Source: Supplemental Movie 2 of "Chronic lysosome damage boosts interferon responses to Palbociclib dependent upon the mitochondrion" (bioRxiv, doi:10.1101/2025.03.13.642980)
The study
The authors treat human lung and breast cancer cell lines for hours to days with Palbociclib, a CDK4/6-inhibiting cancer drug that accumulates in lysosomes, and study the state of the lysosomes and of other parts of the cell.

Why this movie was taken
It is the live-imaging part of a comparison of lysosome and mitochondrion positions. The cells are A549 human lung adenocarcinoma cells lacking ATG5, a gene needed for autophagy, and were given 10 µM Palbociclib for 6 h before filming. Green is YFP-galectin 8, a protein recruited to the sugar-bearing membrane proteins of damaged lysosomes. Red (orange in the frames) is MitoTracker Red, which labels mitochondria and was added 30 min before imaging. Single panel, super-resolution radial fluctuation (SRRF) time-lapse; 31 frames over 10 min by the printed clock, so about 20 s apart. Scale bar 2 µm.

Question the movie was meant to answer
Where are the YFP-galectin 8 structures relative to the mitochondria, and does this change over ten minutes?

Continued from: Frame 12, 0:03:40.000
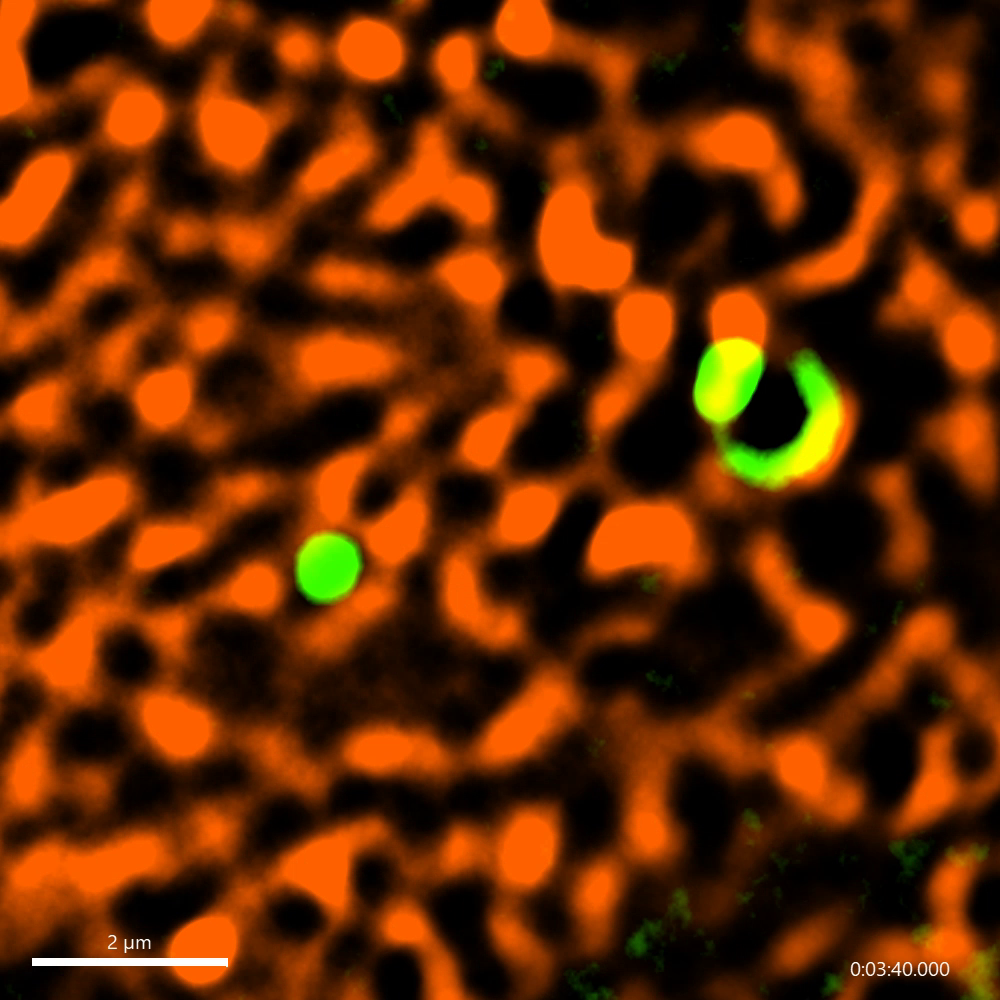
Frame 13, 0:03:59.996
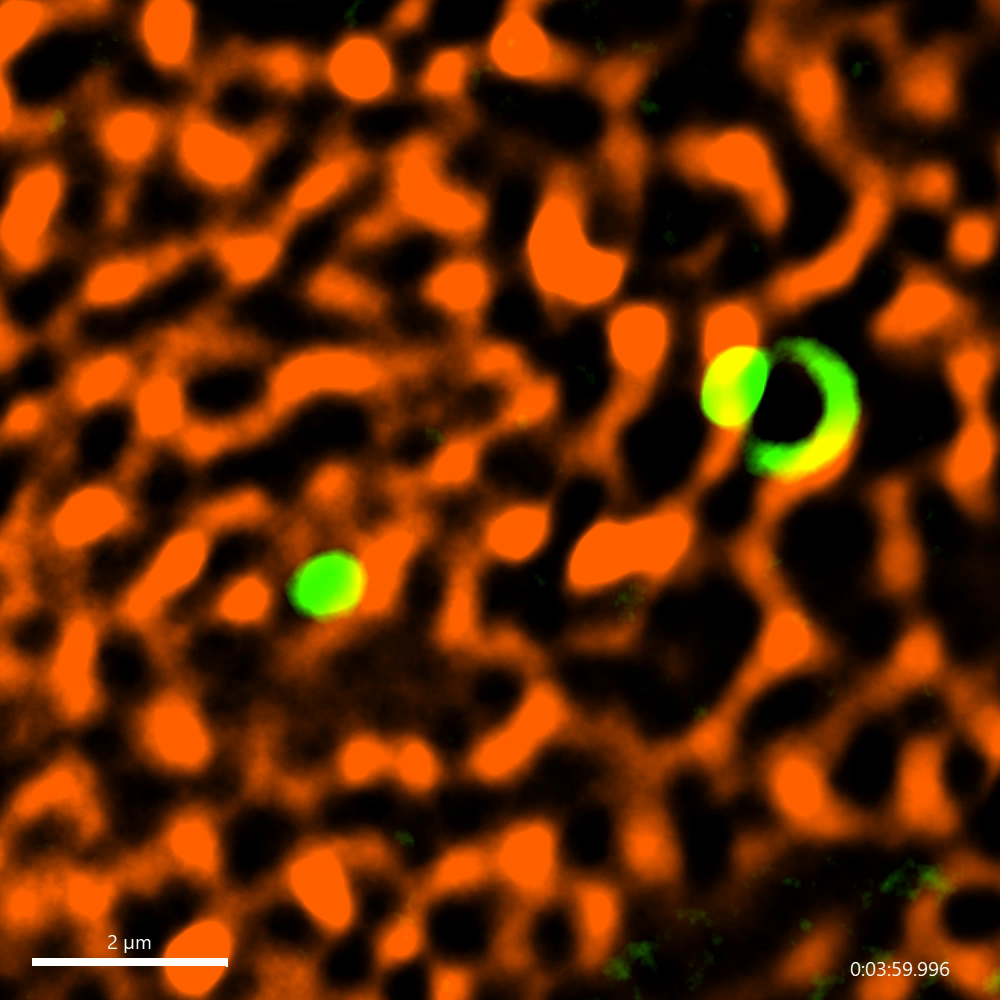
The swollen lysosome swings back around its compact partner, undoing much of the pivot seen at 3:40, so the pair probably rocks about a flexible attachment. The ring shifts about 0.2 µm away from the central body while nearby mitochondria move about 0.15 µm roughly the opposite way, so drift cannot carry it, and its compact partner moves only about 0.1 µm. The pair stays together, with the partner again filling the coat's gap. The galectin 8 coat once more arches over the lumen, so tilt or focus that alters its outline may supply part of the apparent movement.

The mitochondrial bead still touches the partner's top, but overlap withdraws from the ring's outer flank to its lower arc. There a mitochondrial strand now reaches the ring's base, and another runs beneath the partner. The association persists while its apparent contact sites change, although depth overlap remains possible.

The central body moves about 0.2 µm as a mitochondrion closes against its flank. Farther away, a short mitochondrial rod becomes a longer, curved tubule, by extension, joining or focus, so remodelling is not confined to damaged lysosomes.

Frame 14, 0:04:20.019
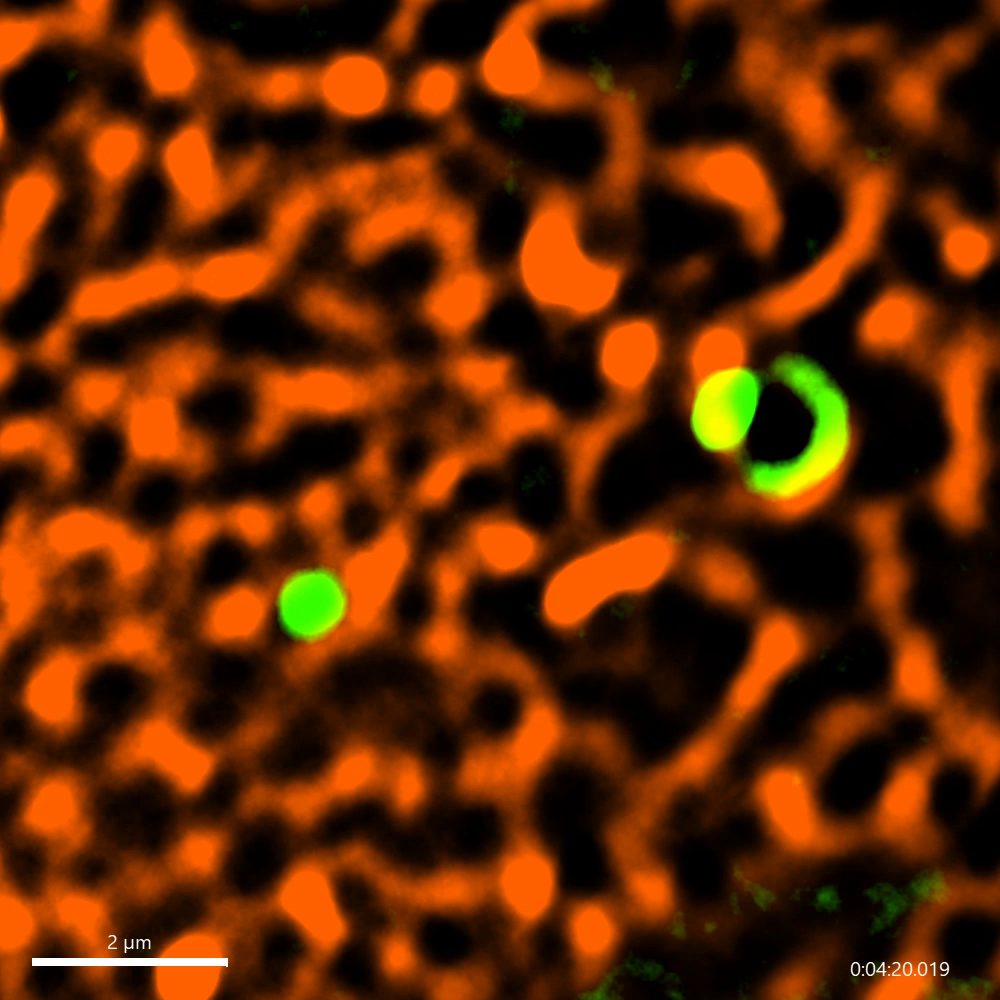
The damaged pair keeps its closest mitochondrial partners while its weaker connections change. The ring moves about 0.2 µm and its compact partner about 0.25 µm; the mitochondrial bead moves with the partner and still caps it. The next mitochondrion along and the field as a whole also shift about 0.2 µm in a similar direction, so drift accounts for nearly all of this and the shared step is no test of attachment. What counts is that the arrangement of ring, partner and bead hardly changes. Mitochondrial signal also stays on the ring's lower arc, although the strands that had reached its base and run beneath the partner fade and leave gaps. They may have retracted or left focus, so those were probably less stable neighbours.

The central body moves about 0.25 µm and loses the overlap along its edge, but a mitochondrion remains against its flank, consistent with side-by-side contact.

Far from any galectin 8-coated lysosome, two mitochondria draw together end to end, leaving a narrow junction. This could be contact before fusion or simple alignment, and shows again that the network remodels without damaged lysosomes nearby.

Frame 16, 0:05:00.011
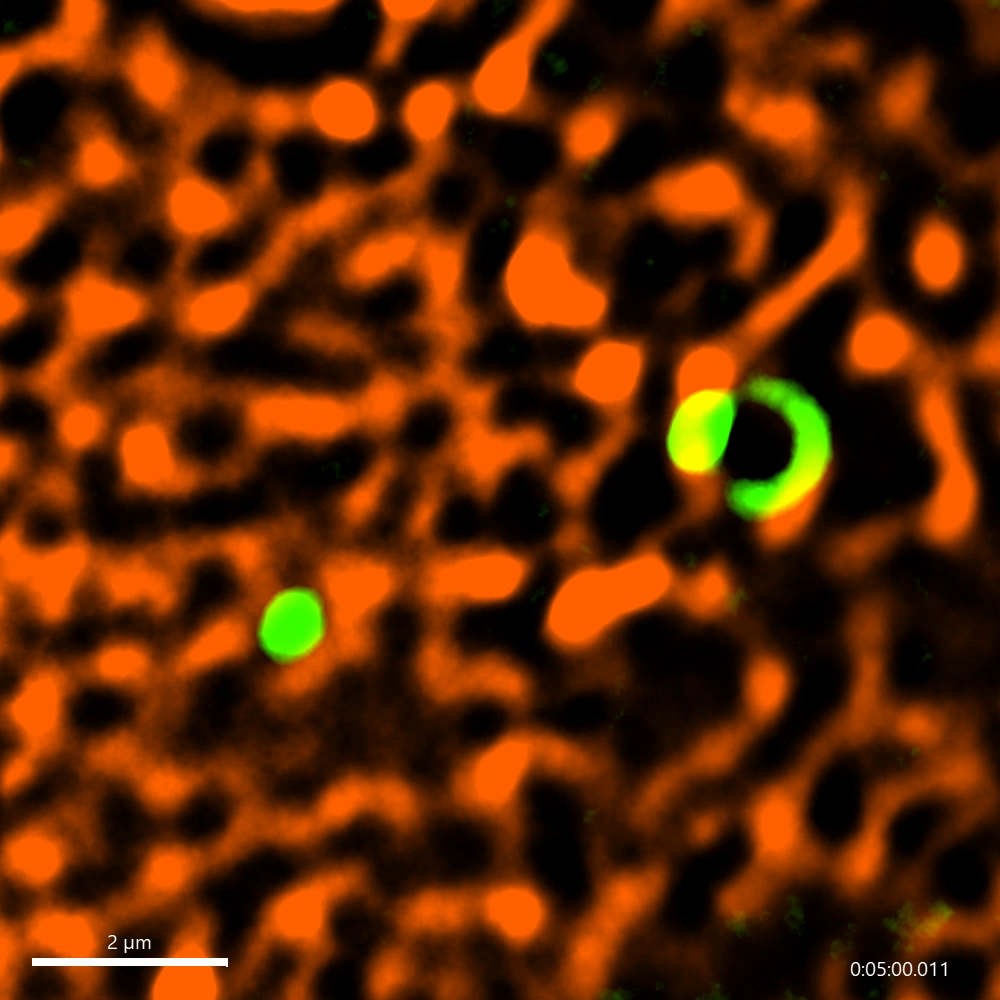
The damaged pair rocks as a unit that bends but does not come apart. In the first 20 s the compact lysosome swings about 0.3 µm down the ring's flank while the ring barely moves. By the end it has returned to nearly its starting position relative to the ring. This reversible swing suggests a flexible attachment or tight confinement, though tilt may contribute.

The mitochondrial bead briefly loses most of its overlap with the partner and abuts the ring's upper shoulder, then caps the partner again. Mitochondrial signal persists on the ring's lower arc and reappears beneath the partner, so its earlier fading was probably focus rather than retraction. Net movement of about 0.3 µm matches surrounding mitochondria and the central body, so it reflects drift. The central body keeps its mitochondrial flank.

The bead now connects more clearly with a long tubule on its other side, perhaps end to end. Elsewhere, the two mitochondria that had drawn together separate again, so that contact did not lead to lasting fusion.

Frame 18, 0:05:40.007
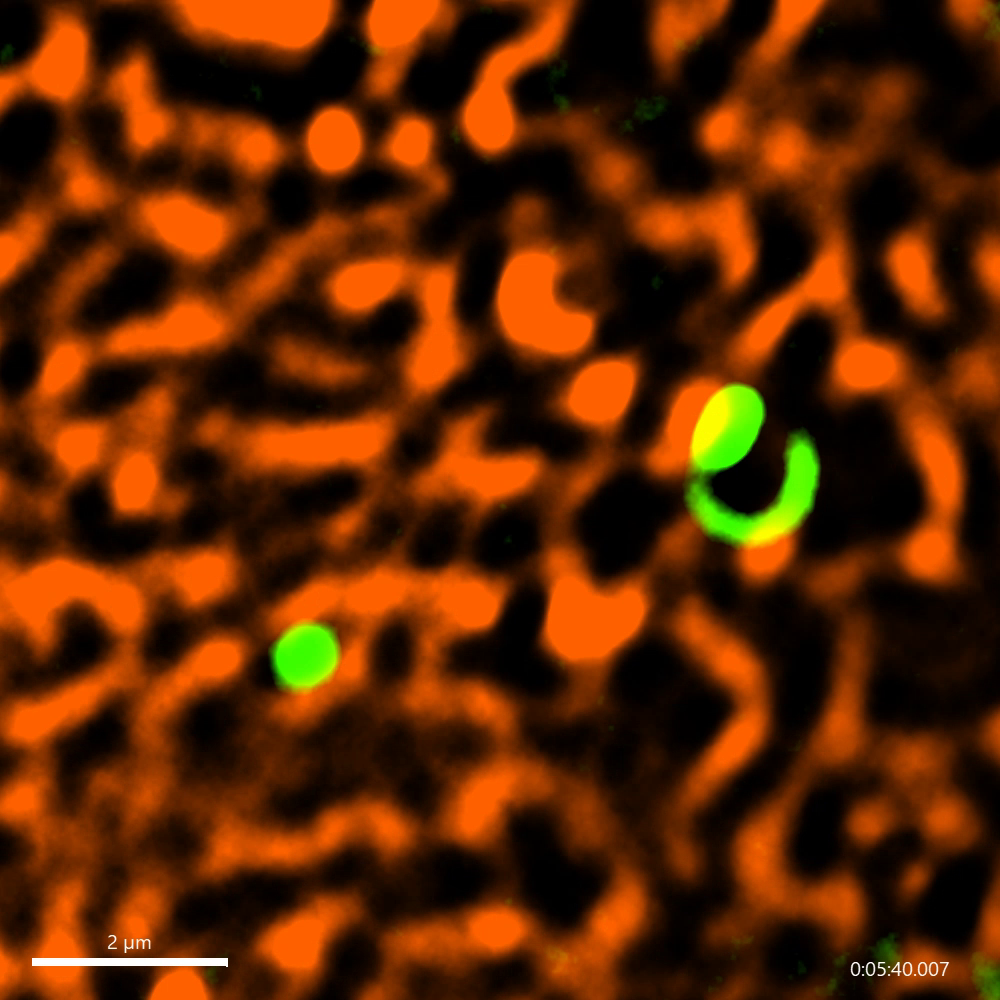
The damaged pair turns together, and mitochondrial contact survives while its position shifts. For the first 20 s the pair only drifts about 0.15 µm with its neighbours. In the next 20 s the compact lysosome moves about 0.35 µm against the drift, and both ends of the ring's coat gap turn with it by roughly 50°. The gap therefore seems to belong to the ring near this junction, and in-plane rotation, besides tilt or focus, may explain some earlier crescents.

The mitochondria do not turn with the pair. The bead moves from capping the partner to lying along its flank, and the signal under the ring keeps nearly its old position. The lysosomes probably roll against their mitochondrial neighbours, fitting a loose or renewable association better than one fixed tether, though depth overlap remains possible. The bead's link to the long tubule is lost by 5:20, so it was transient.

The central body drifts with its surroundings to 5:20, then slips about 0.2 µm across the drift while its mitochondrial neighbours do not, and mitochondria above it form a more continuous strand. It therefore has some freedom to move within its mitochondrial surroundings.

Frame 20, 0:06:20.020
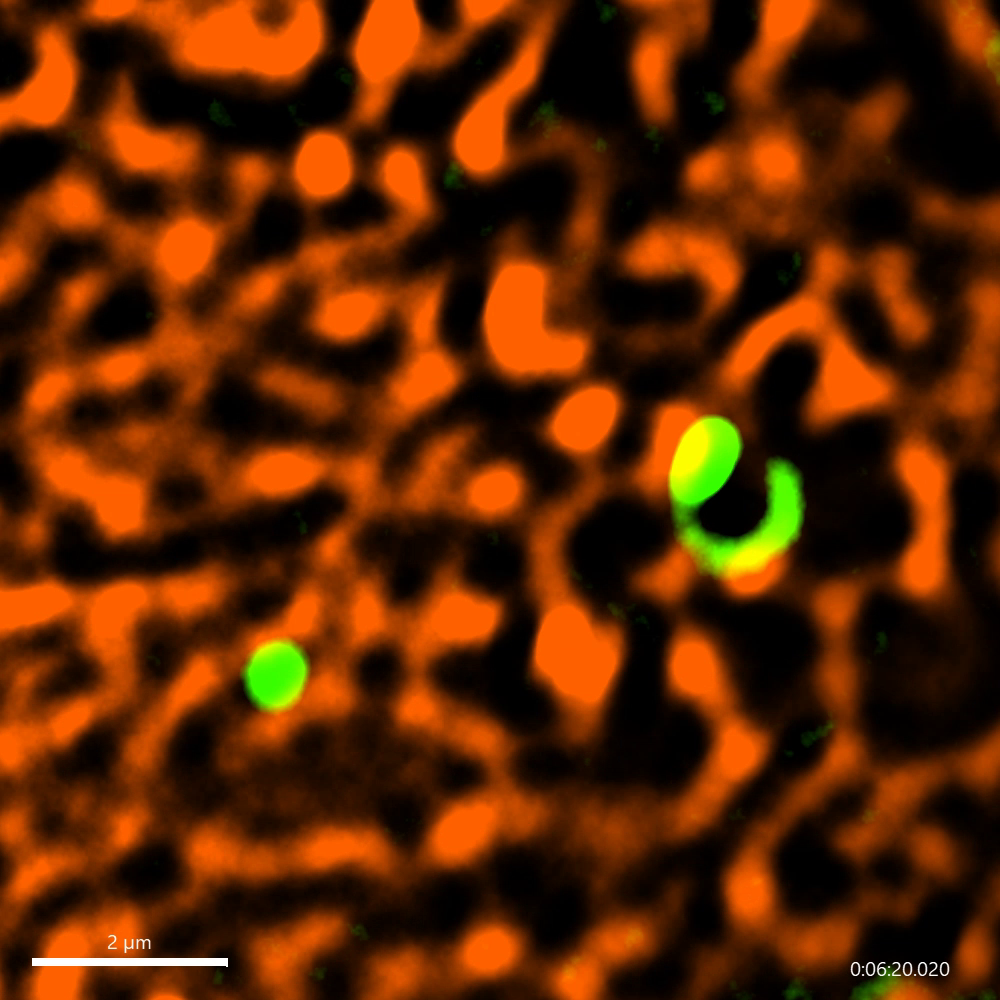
The damaged pair now rides with its surroundings, keeping its mitochondrial contacts without turning further. The compact lysosome moves about 0.4 µm and the ring about 0.35 µm, while nearby mitochondria move 0.25-0.3 µm the same way, so drift accounts for most of this. The coat gap keeps its orientation, making the earlier roll a brief episode rather than steady rotation.

The mitochondrial bead stays along the compact lysosome's flank and overlaps it slightly more, and the patch under the ring travels with it. These renewed positions have therefore lasted at least 40 s, supporting a stable association, although shared drift cannot distinguish tethering from confinement.

The central body slips back about 0.2 µm across the drift by 6:00, reversing its previous excursion, as expected for a body rattling in a confined pocket. The strand above it breaks into patches, yet mitochondrial signal still borders it.

Connections in the surrounding network turn over faster. About 1 µm beyond the ring, an arched mitochondrion links through a bead to a long tubule by 6:00; by 6:20 the bead remains with the arch but the tubule has separated, consistent with transient contact or focus.

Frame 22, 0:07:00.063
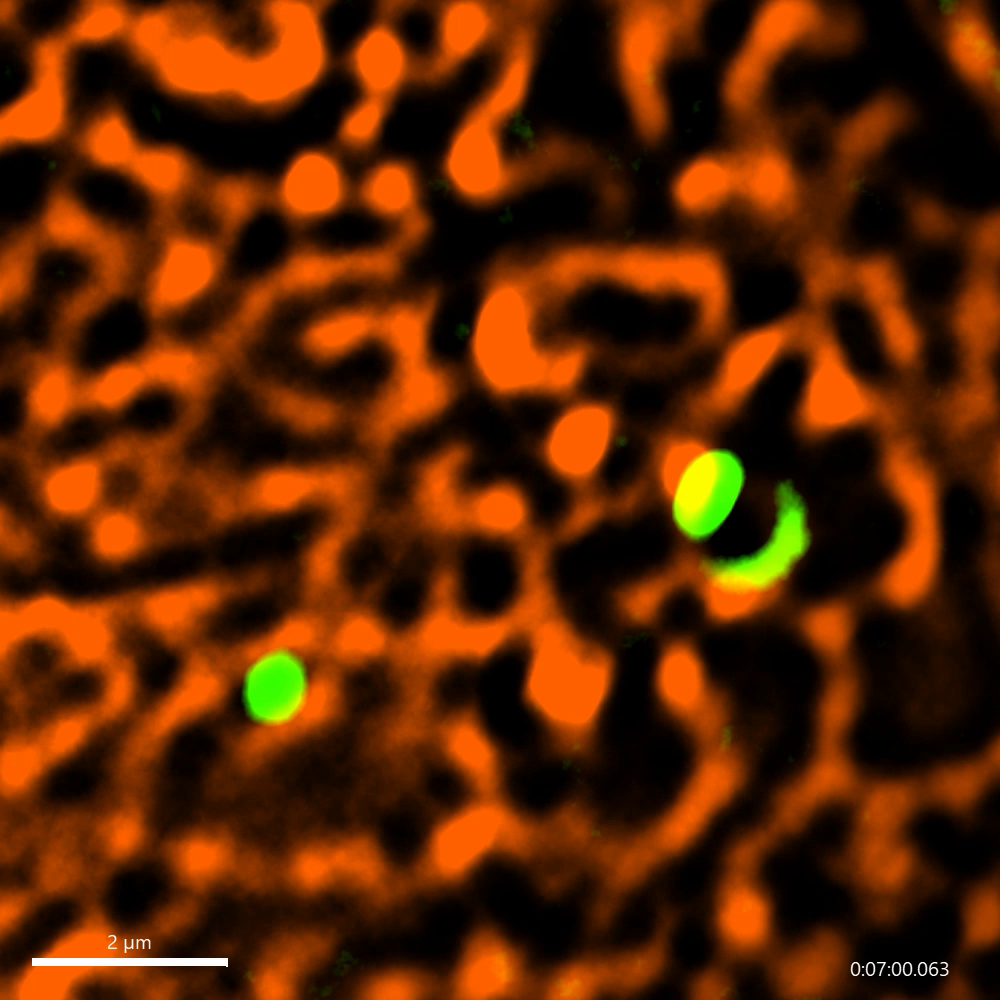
The damaged pair stays among its mitochondria, but the visible galectin 8 link between the two lysosomes breaks in the last 20 s. The ring's coat fades on the side next to its partner, leaving a gap of about 0.3 µm, while the far end persists. The partner moves about 0.35 µm and the ring about 0.2 µm, bringing them slightly closer, so tilt or focus is likelier than detachment or local galectin 8 loss. Because one coat edge can fade alone, the gap is a less secure marker of the roll I inferred earlier.

The mitochondrial bead keeps pace with the partner and overlaps about half of it, and mitochondrial signal remains under the ring. Nearby mitochondria move about 0.25 µm the same way, so drift contributes. The central body moves only about 0.1 µm and keeps its mitochondrial border.

Beyond the pair, a hooked mitochondrion reaches an L-shaped neighbour, forming a partial loop, while the arch separates from its bead by 6:40; network connections remain transient.

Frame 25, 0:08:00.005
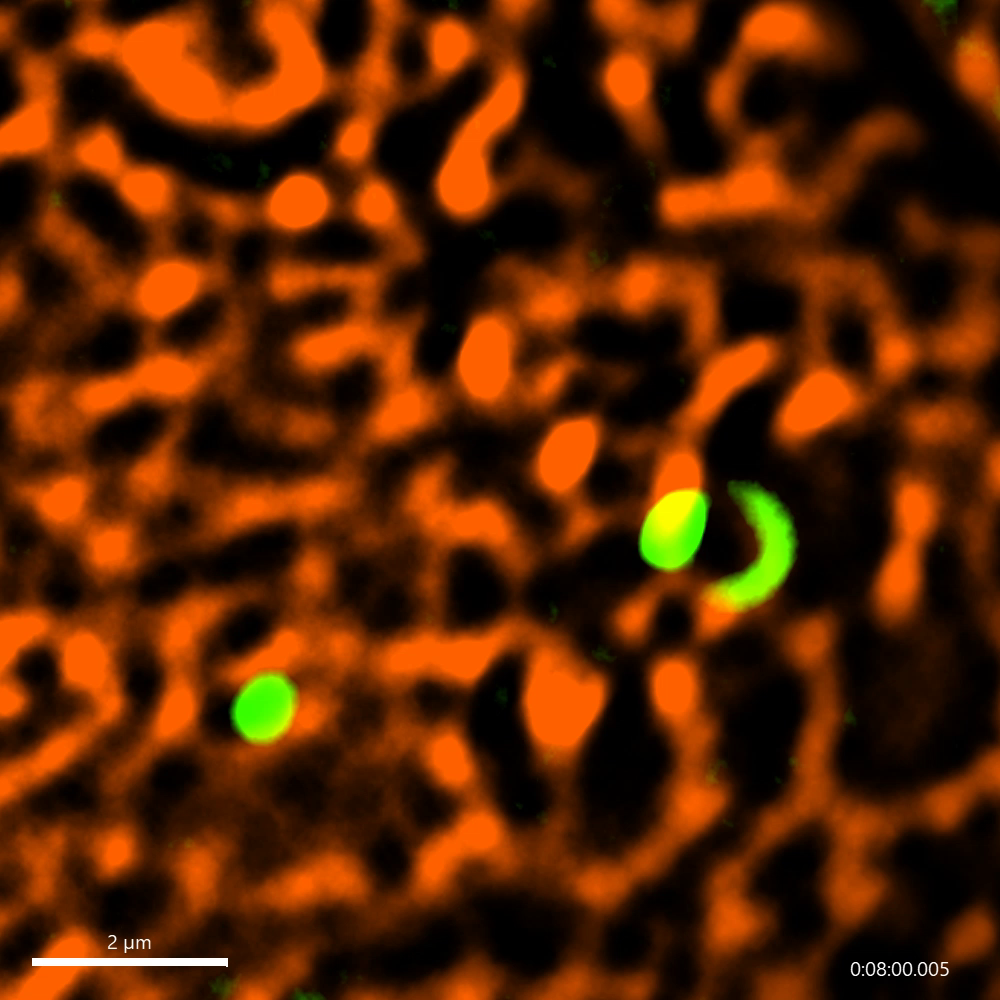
The damaged pair rolls again against its mitochondrial neighbours, mostly within the first 20 s. The compact lysosome moves about 0.5 µm in all, whereas the ring, central body and nearby mitochondria move about 0.2 µm, roughly local drift. Both ends of the ring's coat gap turn with the partner, by about 20-45°, supporting the earlier inference that the pair rotates as a loosely joined unit. The upper end also lengthens over the lumen, so tilt or focus contributes.

The mitochondrial bead hardly moves as the lysosome slides past, changing from flank to cap, the reverse of its shift in the earlier roll. Contact therefore persists while its site changes, as expected for a renewable association. A dim neck now links the bead more clearly to the mitochondrion above. Overlap under the ring shrinks to its lower tip.

Beyond the pair, the partial loop breaks into patches, and a mitochondrion past the ring narrows at its middle, through constriction or focus. The central body keeps its mitochondrial border.

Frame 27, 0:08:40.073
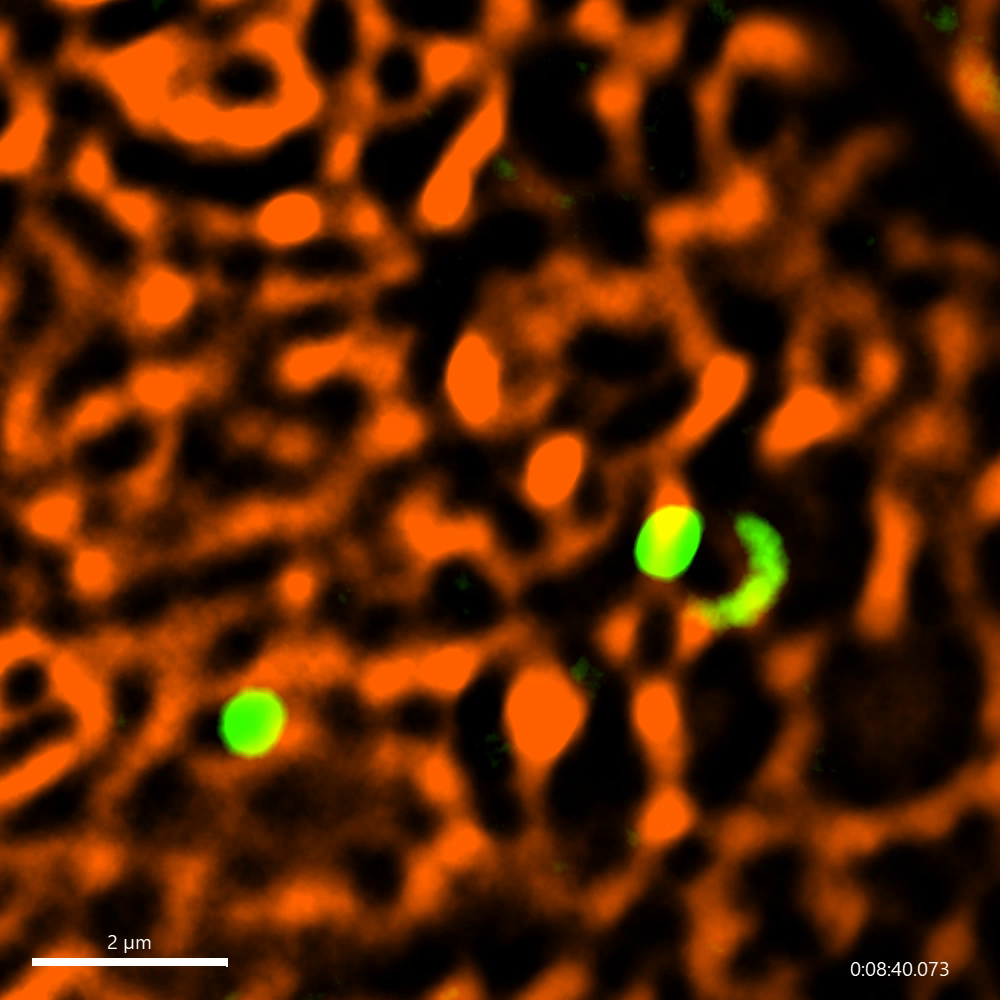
The damaged pair settles after its roll, mostly riding local drift while keeping both mitochondrial contacts. The ring moves about 0.25-0.3 µm and its compact partner only about 0.15 µm, against about 0.2 µm for nearby mitochondria and the central body, so little active movement is needed. The mitochondrial bead moves slightly farther than the partner and still caps it. Its overlap deepens by 8:20 and persists, so the cap position has lasted at least 40 s. Mitochondrial signal also spreads along the ring's lower arc, while the galectin 8 coat becomes thinner and patchier, more likely through tilt or focus than loss of the protein. The central body keeps its mitochondrial flank.

The mitochondrion past the ring that looked pinched is an even rod by 8:20, so its narrowing was not division. More than 5 µm from any galectin 8-coated lysosome in view, a U-shaped mitochondrion closes into a loop. Mitochondria in other stressed cells can form such loops, but its ends may only overlap in depth.

